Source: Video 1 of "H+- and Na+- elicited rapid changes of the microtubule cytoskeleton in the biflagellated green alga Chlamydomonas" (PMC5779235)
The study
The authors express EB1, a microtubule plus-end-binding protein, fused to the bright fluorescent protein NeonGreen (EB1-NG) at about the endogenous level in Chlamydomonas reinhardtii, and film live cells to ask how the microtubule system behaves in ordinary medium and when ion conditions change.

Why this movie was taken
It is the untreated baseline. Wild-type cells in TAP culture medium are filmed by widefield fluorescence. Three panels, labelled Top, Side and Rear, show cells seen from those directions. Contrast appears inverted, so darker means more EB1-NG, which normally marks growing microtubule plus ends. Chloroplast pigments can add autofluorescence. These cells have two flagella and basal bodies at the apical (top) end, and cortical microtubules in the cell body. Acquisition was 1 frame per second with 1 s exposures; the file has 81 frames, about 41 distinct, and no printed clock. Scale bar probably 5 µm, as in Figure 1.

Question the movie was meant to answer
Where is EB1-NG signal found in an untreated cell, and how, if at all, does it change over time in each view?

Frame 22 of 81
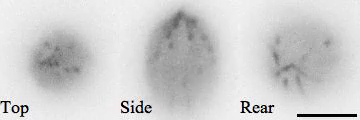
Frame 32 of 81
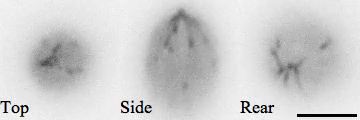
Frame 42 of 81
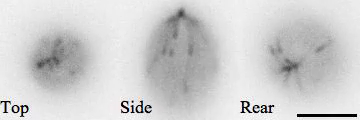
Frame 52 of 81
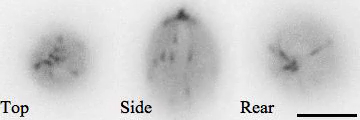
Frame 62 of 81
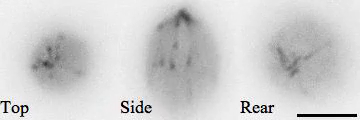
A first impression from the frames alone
Three successive comets on nearly one meridional line, spaced about 2 µm apart. Seen: the inner left comet runs rearward. A second comet, visible near the apex by frame 42, follows almost the same line. By frame 80 the spot separating from the apical pool lies behind both. At frame 80 the gaps are roughly 1.9 and 2.3 µm. Inference: at about 0.1 µm/s this corresponds to launches about 20 s apart from one origin or along one guide. That would be repeated, perhaps paced, starts at one rootlet or basal-body site. Three comets cannot establish a period, and chance alignment in projection is possible. The notes described side-by-side runs and two followers in the top view, but not this train.

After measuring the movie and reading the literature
Three alga microtubule tips only roughly in line
In one algal cell, three growing microtubule tips really do follow one another down one side, but the first two keep lanes about 0.3 micrometres apart, another tip starts between them, and 40 seconds of film cannot show whether starts are timed or share an origin.

What is missing comes first. Whether these comets share an origin or guide, or start on a beat, needs depth, marked rootlets and launch times over minutes in several cells. None can be had from these files, so the interpretation stays untested. What follows rests on one set of comets in one cell.

In Chlamydomonas, microtubules grow from the basal-body region at the apex down under the cell surface, and EB1 marks their growing ends as comets. The first reader saw three in file and proposed repeated, perhaps paced, launches.

The comets are real. The file holds 41 distinct frames at one per second. A is visible throughout, B for 28 s, and C for the last 10 s as it leaves the apical pool. The final gaps are 1.75 and 2.27 µm, close to those reported. Speeds beyond the apex, 5.6-6.4 µm/min, fit the paper's mean of 5.81.

The single line is only approximate. At 7 of 7 matched depths B runs 0.27-0.36 µm to the right of A. The cell body moved sideways by no more than about 0.04 µm, though rotation was not measured. A fourth comet, D, leaves between A and B, at first nearer A's line than B is, then veers away to 1 µm. With D included the steps are about 10 s (D to B) and 22 s (B to C).

Some measurements favour the first reader. B and C are only 0.16 µm apart, too close to separate by widefield imaging. A-B at its shallowest measured depth and B-C are both about 20-22 s, although A-B shrinks to 15 s further down. A and B run nearly parallel. One compressed cell in Video 3 also has two comets in tandem, 4.3 µm apart: 1 of 5 other movies, four of them only sampled by eye.

A rough simulation of random launches gives such a lane in 18-78% of movies. Its geometry and rates are assumed, so it shows only that chance alignment is plausible.

The paper already shows this cell: the last side panel of Figure 1b holds all three comets, unremarked. It says births appeared stochastic and were not measured. It reports tandem comets only after acid and wash. What remains new is a few offsets and intervals from one cell.

I favour separate microtubules from a narrow apical source, aligned by chance, at about 70%; a shared sector is next at 20%. Pacing has no support beyond two intervals.

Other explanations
1. Shared sector or origin without pacing: about 20%. For: A plus three filmed starts (D, B, C) lie left of the midline; four apical spots in the paper. Against: the apical pool is unresolved, right and edge lanes also carry comets, and starts per sector were not counted systematically. 
2. One guide (stable rootlet or older microtubule) followed by successive comets: about 8%. For: B-C indistinguishable from one line, tandem pair in Video 3, tub2 comets moving along existing microtubules after treatment. Against: A-B offset 0.27-0.36 µm at 7 of 7 depths, wider than one bundle should be (inference), unless the cell rotated. 
3. Artefact (drift, duplicated frames, noise): about 2%. Against: tracks last 10-41 s and body shift is small. 
Pacing (an add-on to 1 or 2, not exclusive): untested, about 2%. Two intervals only, one falling from 22 to 15 s with depth; two random exponential intervals would agree this closely about 6% of the time (arithmetic).

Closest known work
Nearest: PMC5779235, the source (opened by keyword). Same: this cell, comets from basal bodies, births apparently stochastic, tandem comets after acid and wash. Differs: it does not describe a file of comets in an untreated cell. Left as new: only the lane offsets and intervals for one set in one cell. 
PMC9448001 (opened by keyword): EB1-mNeonGreen in Chlamydomonas; passages read give no trains or pacing. 
PMC4888484 (opened by keyword): four stable rootlets tied to basal bodies; no EB1 dynamics in passages read. 
PMC13750399 (opened by keyword): gamma-tubulin, rootlet and non-rootlet microtubules near centrioles; no launch timing in passages read. 
PMC10104144 (abstract opening only): different question.

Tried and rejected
A first tracker jumped from A to D at t16-17; replaced by velocity-guided sub-pixel tracking checked by overlay. Straight-band kymographs mixed A, B and D and were used only for viewing. Translation as the cause of the A-B offset was rejected; rotation was not. The simulation is illustrative and its wide range (18-78%) cannot decide between chance and a shared sector. No kymographs were made in other movies; Video 3 was examined by peak lists and images, and whether its tandem pair shares one microtubule was not resolved. Eight title-and-abstract searches returned no paper on comet trains or launch intervals in Chlamydomonas.

